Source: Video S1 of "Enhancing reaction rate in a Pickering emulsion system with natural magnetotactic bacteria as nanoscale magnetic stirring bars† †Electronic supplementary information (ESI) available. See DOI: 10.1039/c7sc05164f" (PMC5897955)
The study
The authors take magnetotactic bacteria, strain AMB-1, fix them with glutaraldehyde in buffered saline (2.5 wt%, 24 h, 4 °C), wash them into water, and test whether they can serve as tiny magnetic stirring bars inside the water droplets of a water-in-oil emulsion used for a chemical reaction. Each cell is a strip about 2–3 µm long that contains a chain of dozens of magnetosomes (Fe3O4 particles, about 50 nm each).

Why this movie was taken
It is part of the characterization of the fixed bacteria, before they are used in the emulsion. Many cells are seen under a light microscope with an external magnet applied. The cells are not alive, and no fluorescent label is mentioned for this movie. It is a single panel with no printed clock or scale bar; the frame interval, field strength, and the magnet's speed and switching times are not given. The liquid is presumably water. The bright round objects are not identified in the paper.

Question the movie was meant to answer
How, if at all, do the fixed bacteria respond to an external magnet, and does their orientation or position change over time?

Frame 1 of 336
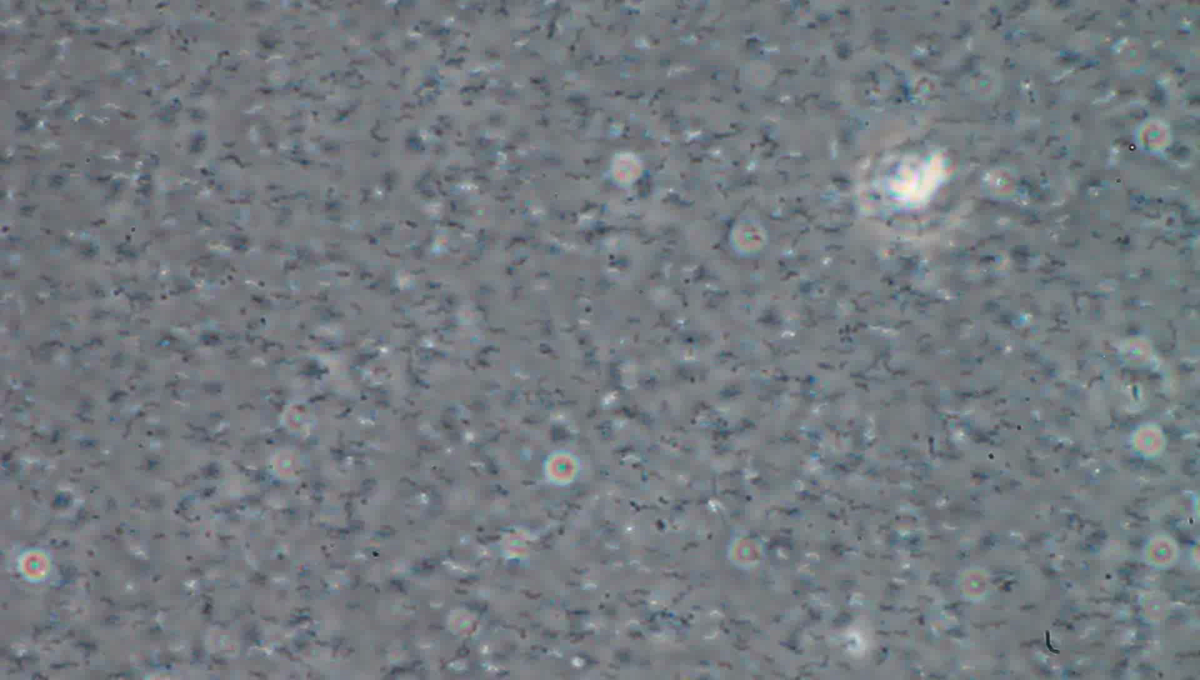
The system is a dense suspension of dead AMB-1 cells, each still carrying a compass needle. In living AMB-1, magnetosomes, which are membrane-bound Fe3O4 crystals, are held in a chain along the cell by a protein scaffold, so their moments add up to one dipole along the long axis. A field turns the whole cell passively, while flagella do the swimming. Glutaraldehyde has crosslinked the proteins and ended motility, but it should leave the magnetite intact and probably locks the chain to the cell body. The experiment therefore asks whether magnetic torque alone can still turn these cells against viscous drag. A uniform field would only rotate them; pulling them along requires a gradient.

At this moment the population already looks ordered. Most of the thin, dark, often wavy cells lie near one shared axis, although a minority sit crosswise, bent or joined in short strings and small clumps. Those exceptions could be cells stuck to the glass, weakly magnetic cells or aggregates. The shared axis suggests that a field is already acting, but flow or drying could also align rods, and one still frame cannot separate these. Blurred cells lie at other depths. The bright round bodies are unidentified and may be non-magnetic debris.

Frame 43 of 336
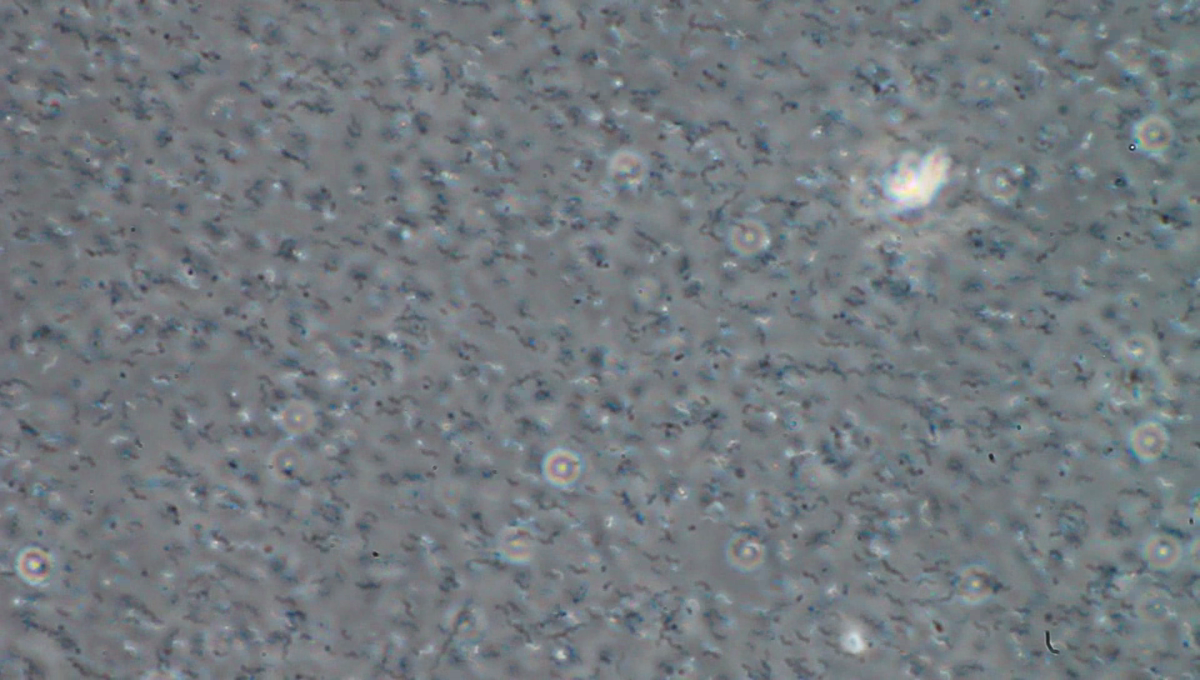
The dead cells are spinning together as compass needles, which shows that fixation left enough magnetic moment coupled to the cell body to rotate it. From frame to frame their shared axis always advances clockwise, by roughly 7–30°, and goes fully round in 20 frames. The cells have therefore made two turns and now lie slightly past their starting axis. Because each pose follows continuously from the last, the population is rotating and not rocking, as expected if a magnet is being turned steadily.

The two halves of each turn differ: cells pass flat once tightly aligned and once loosely. A rod looks the same after half a turn, so the field probably differs between the halves, or some cells fail to follow all the way.

Flow or drying, which I left open earlier, cannot explain this repeated turning. The cells do also slip together past the bright round bodies, by a little less than a cell length per turn and always the same way. Slow flow past bodies stuck to the glass fits this, though a weak gradient pull remains possible. A few cells and clumps stay out of line, probably stuck or weakly magnetic.

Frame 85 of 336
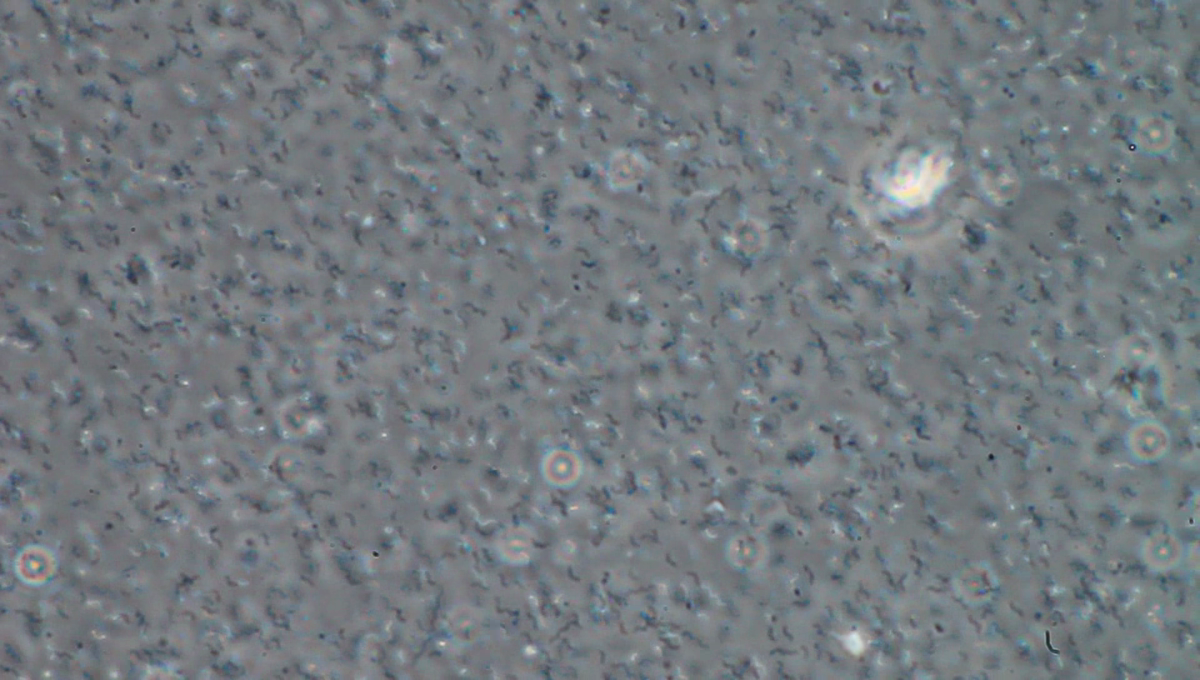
The dead cells make about two more full turns, again clockwise and once every 20 frames, so they keep step with a steadily repeating field. Each turn has the same rhythm: the axis moves slowly while alignment is tight near the first flat pose, then swings quickly through the loosely aligned steep stage half a turn later. Now they lean obliquely, shortly after a tight flat pass.

One long, helical cell or string does not go round. It rocks between nearly flat and oblique, once per turn, while drifting along with its neighbours. Since it drifts, it is not fixed to the glass. Probably its drag is too large for its moment, so it lags until the field overtakes it and swings it back: drag rises much more steeply with length than moment does.

A clump also changes its outline and long axis as the cells turn, either because its members give it a net dipole or because each member turns separately. The population's slow, shared slip past the stationary round bodies continues and quickens slightly, which suits a slow flow, though a gradient pull cannot be excluded.

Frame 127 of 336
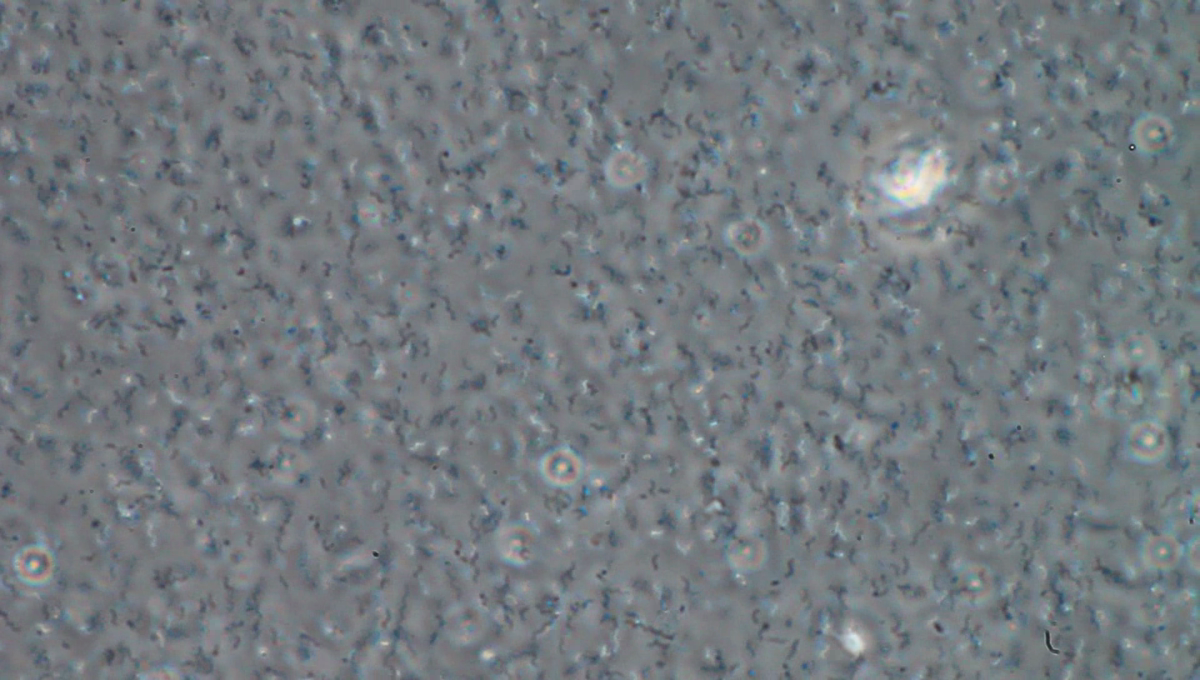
The dead cells keep following the field through about two more full turns, so fixation has not left them sluggish or progressively stuck. The shared axis takes the same 20 frames per turn and the same clockwise sense as at the start, and the cells now stand steeply, a quarter turn past their tightly aligned flat pose. Within each turn the pace still rises and falls in the same places, so the unevenness belongs to the cycle of the field and the cells' lag, not to irregular handling.

Some multicell strings now lie across the prevailing axis. They may be stuck, or lagging: an end-to-end string gains magnetic moment roughly with its length, but rotational drag rises much more steeply. The compact clump followed earlier looks looser, although tumbling or a change of depth could produce this.

The cells also slip together past the stationary round bodies by more than a cell length per turn, faster than before, and the heading of this slip swings slightly. A uniform drift that changes speed and heading while the turning stays regular looks more like flow of the liquid than magnetic pull, though this is not proof.

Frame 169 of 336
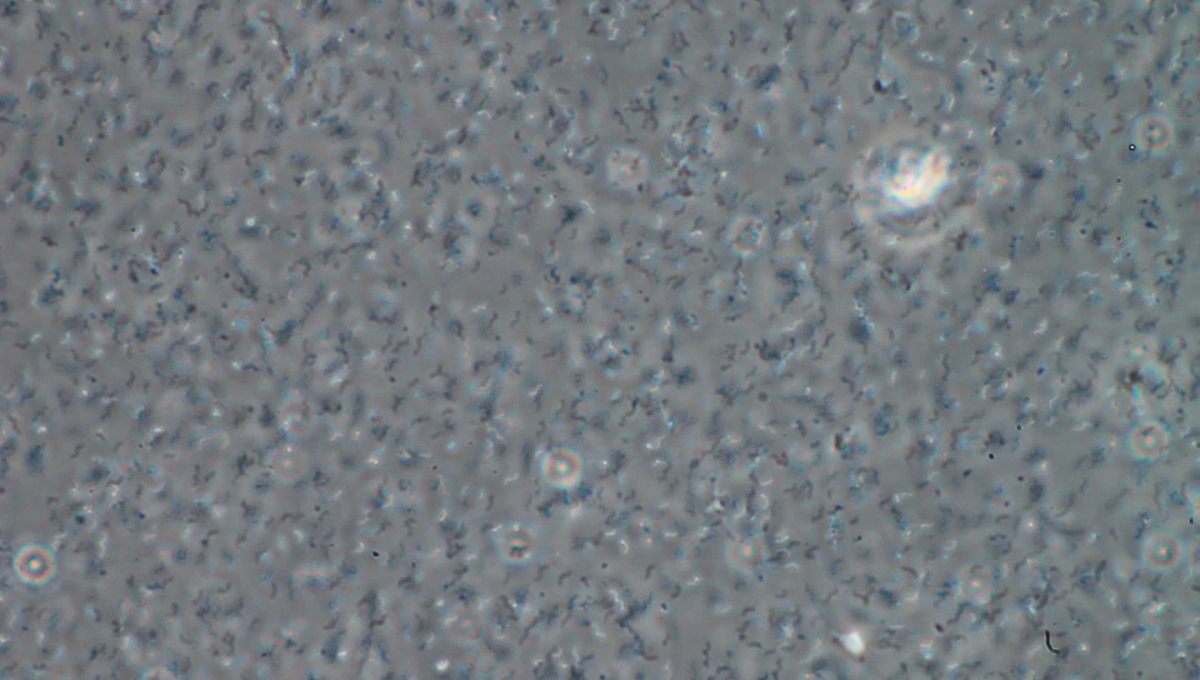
The dead cells complete about two more turns with no sign of tiring, as expected for a passive response driven by permanent moments. Each turn still takes 20 frames in the same sense, and the cells now stand obliquely steep, going into the looser half of the turn.

Alignment is not equally tight at every stage, and the pattern repeats once per full turn, not once per half turn. It is tightest at one flat pass, only about half as strong at the next, and weakest at the steep stage after that. Probably the field in the focal plane is weaker through that half, or some cells slip and point elsewhere. The cells' outlines hardly shorten when order is lost, which favours a spread of directions within the plane over most cells tipping end-on. A multicell string now lying across the axis would fit such lag.

A bright speck creeps one way along with the cells, while the round bodies stay put and are probably stuck to the glass. The whole population is moving with it, by about a cell length per turn. Slow flow is the likeliest cause, but it would not explain the repeated turning.

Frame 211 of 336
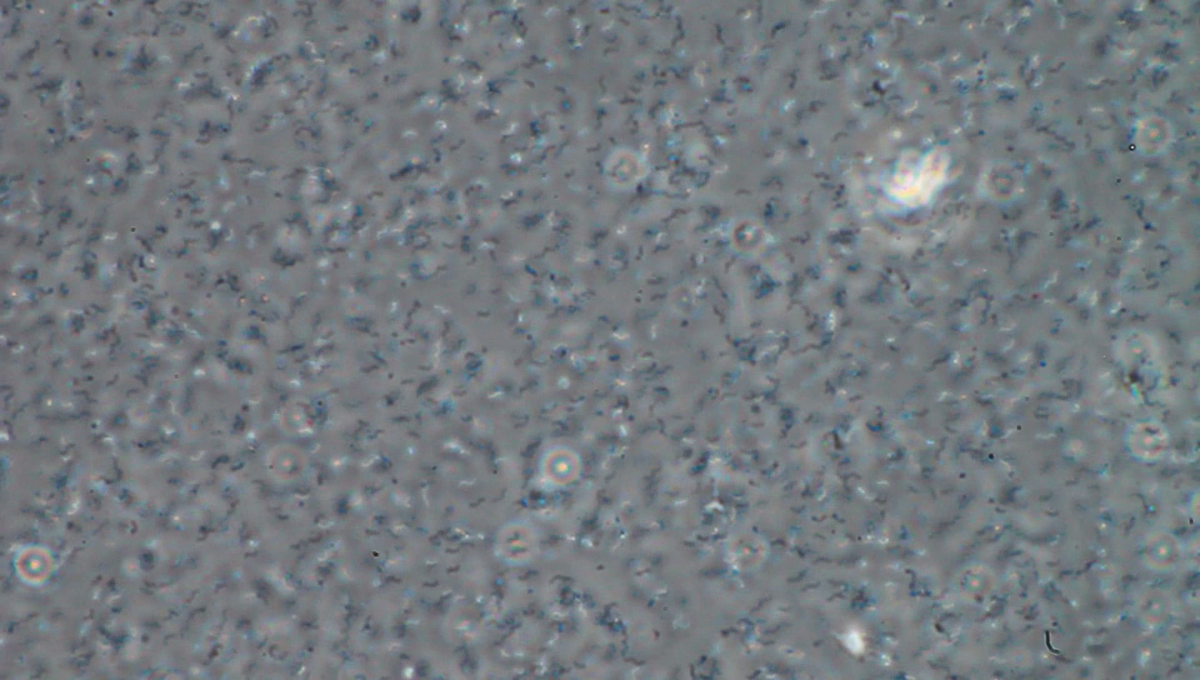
The dead cells go round twice more, again in 20 frames per turn and without a reversal. Some cells can be followed singly: one with a distinct bent outline turns through successive poses about its own centre and returns to its first pose a full turn later, while it drifts slightly. The shared axis is therefore the sum of many cells each rotating in place. The cells now lie almost flat in the looser half of the turn.

Near the middle, a loose group looks like an upright string each time its cells stand steep, and like a stack of short rungs when they lie flat. The group keeps its upright arrangement while its members turn, so neighbouring cells lining up would explain the string; it need not be one body pulled out by a common dipole, although attraction between the moments may help hold such cells close. This also weakens my suggestion that every crosswise string must be stuck or lagging, since some may be chance rows of turning cells.

The cells keep slipping past the round bodies by about a cell length per turn, yet stay spread throughout the field, with no build-up toward one side.

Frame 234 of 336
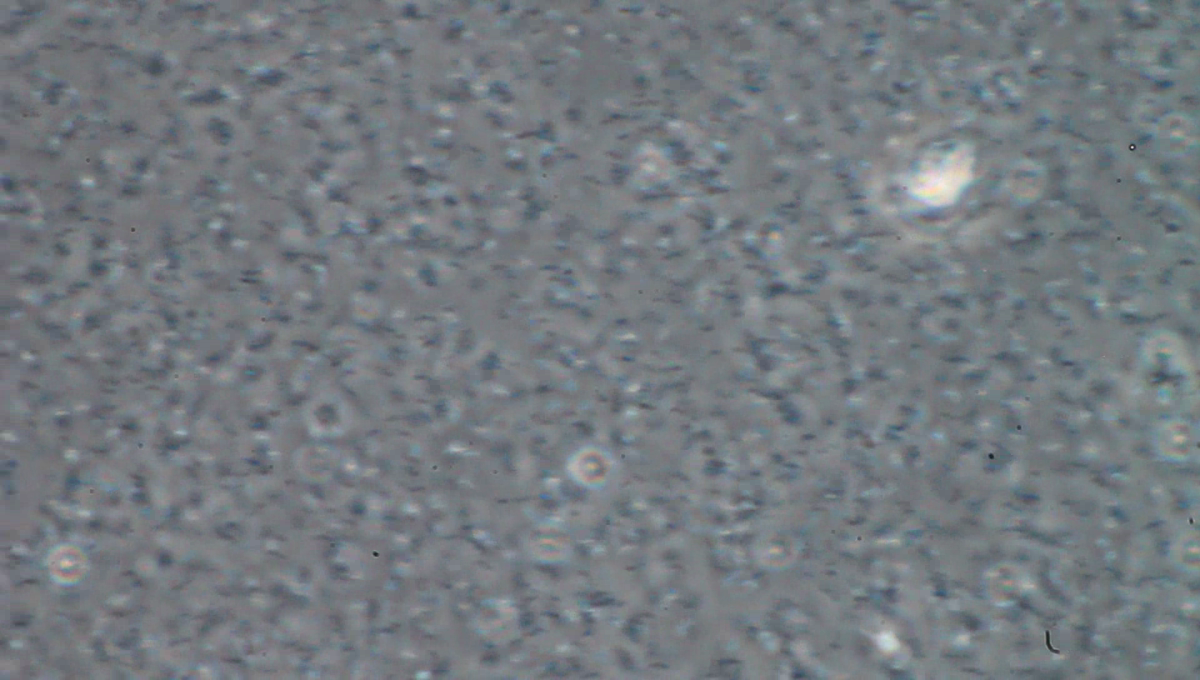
The dead cells complete one more full turn before the whole specimen shifts, and that shift should not be read as magnetic pull. Going round clockwise as before, they pass loosely through flat and steep, tightly through the next flat pose, lean, stand steep and reach flat again about 20 frames later. Their moments still carry them round against drag at an unchanged pace.

At the end, the cells, the round bodies and the large bright mass are displaced together by about the same distance, whereas a few sharp specks and a small hook stay exactly in place. Those marks are probably dirt in the optics, so the slide probably moved, perhaps nudged as the magnet was handled. This sudden shift is quite unlike the slow slip seen until now, in which cells moved past the round bodies and in the opposite direction. A field gradient would pull magnetic cells relative to non-magnetic debris, and flow would vary with depth.

The current flat, streaked look is consistent with the last turn continuing, but blur along the direction of movement could produce much of it, so this moment is weak evidence for tight alignment.

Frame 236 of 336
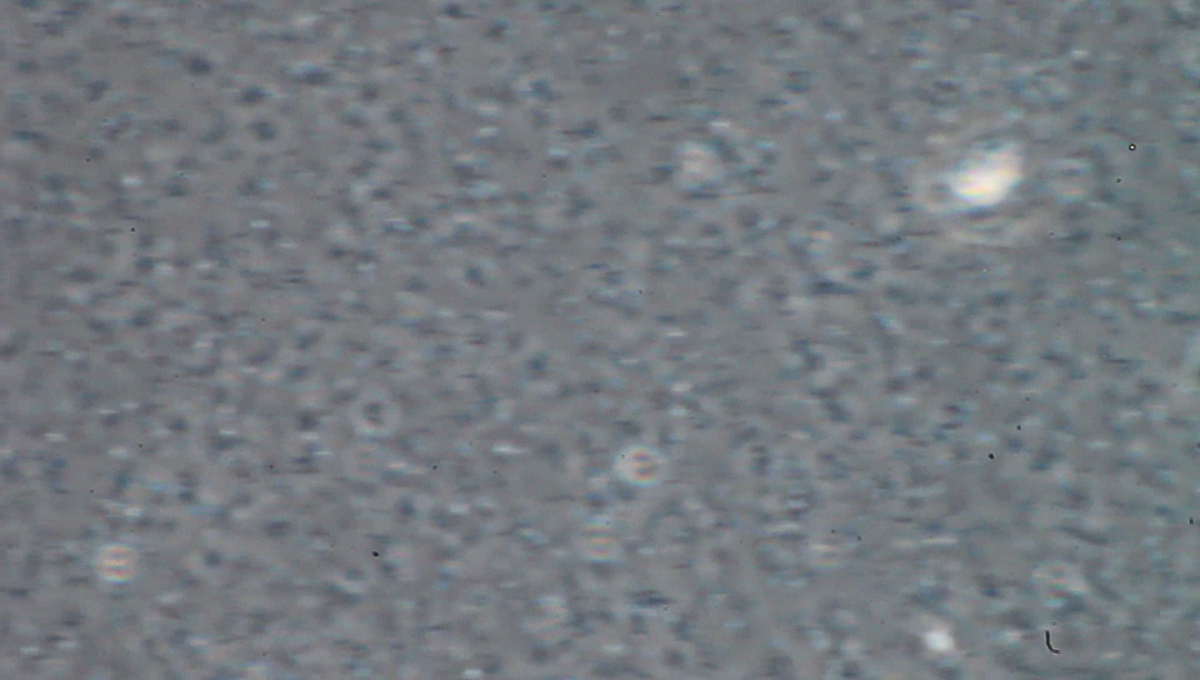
The dead cells show no clear new magnetic response here; the whole specimen keeps sliding the same way, faster in the second half of this short interval. Cells, round bodies and the large bright mass travel together and keep their spacing, while the hook and sharp specks stay fixed, which supports a slide or stage movement. A magnetic pull would have separated cells from non-magnetic debris, and cells of differing moment and drag from one another.

The cells' axes cannot be read well, because even the round bodies are now smeared along the direction of travel, so the flat look is not evidence of tighter alignment. One curved, steep string, or perhaps a chance line of cells, keeps its pose as it is carried along among flatter-looking neighbours. At the earlier pace free cells would turn some tens of degrees over these two frames, so if the magnet is still turning, this string is probably stuck or too slow to follow. That the liquid and its cells move with the slide without visible shear suggests a thin, confined layer, where viscosity damps sloshing.

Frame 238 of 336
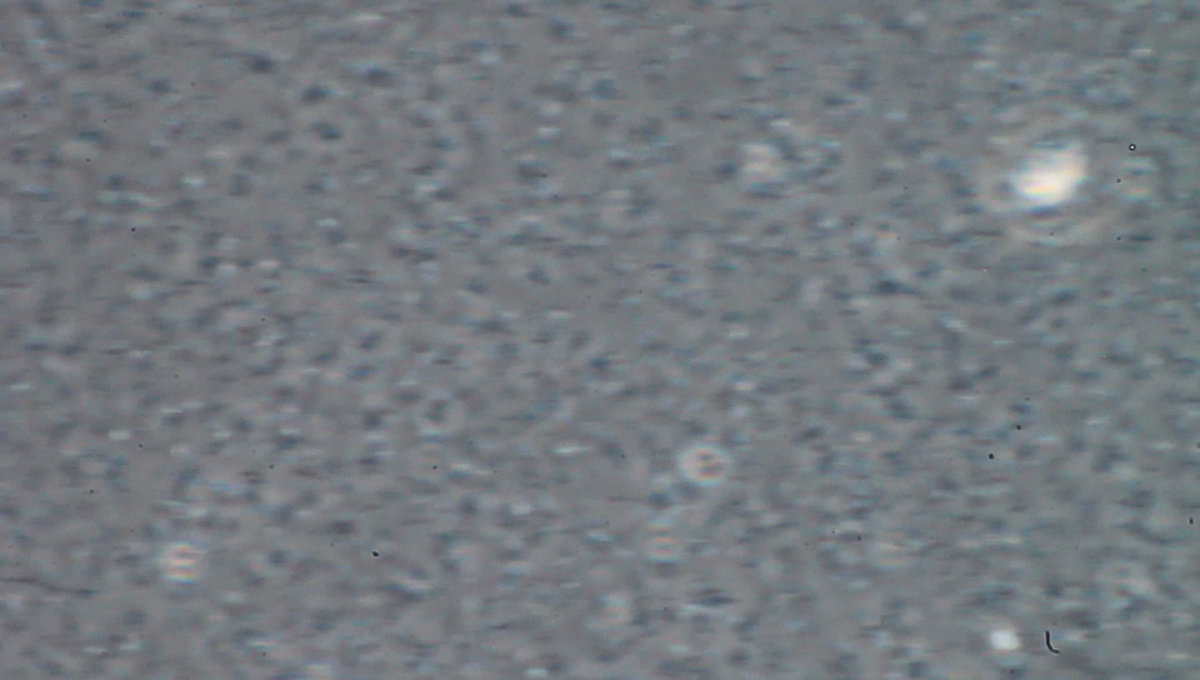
The dead cells show no new turning that can be separated from the motion; they are still being carried along with the whole specimen, now at a nearly steady pace. Cells, round bodies and the large bright mass advance by about the same distance in each half of the interval, while the hook and sharp specks stay fixed, so the slide or stage is still moving and magnetic pull remains an unlikely cause.

The curved, steep string and the small groups beside it keep their shapes and spacing as they travel. Joined cells are therefore not visibly pulled apart by the ride, as expected if the liquid moves with the glass. By now free cells should have turned through roughly a quarter turn or more since the ride began, so the string's unchanged pose suggests that it does not follow the field, provided the magnet has kept its pace. A long, thin, nearly flat string, probably cells end to end, comes into view at the trailing edge. It lies along the direction of travel, where smear also lengthens objects, so its angle is weak evidence for the field's axis.

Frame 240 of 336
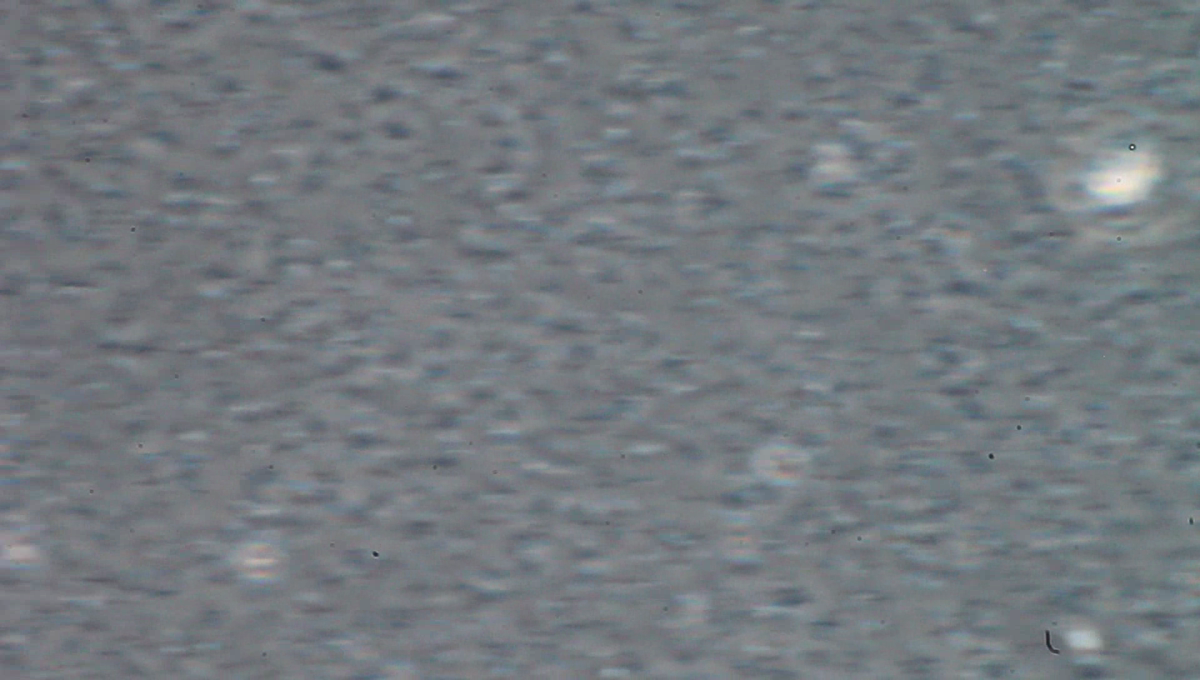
The dead cells are still being carried with the specimen, and no magnetic turning can be separated from that ride. The bright mass, the round bodies and the cell groups near them all move the same way past the fixed hook and specks, and another round body enters at the trailing edge.

The travel is not quite uniform: objects low in the field advance slightly farther than those higher up, mainly in the second half of the interval. This difference follows position, not object type, and includes the round bodies, so it probably reflects a slight pivot of the slide or uneven motion during camera readout, not stronger magnetic pull on some cells.

The cells look flatter and more parallel than before, but the round bodies are also smeared along the travel, so tighter alignment cannot be inferred. Some small groups and steep curved outlines remain recognizable within the smear, consistent with cells and water moving together without strong local shear.

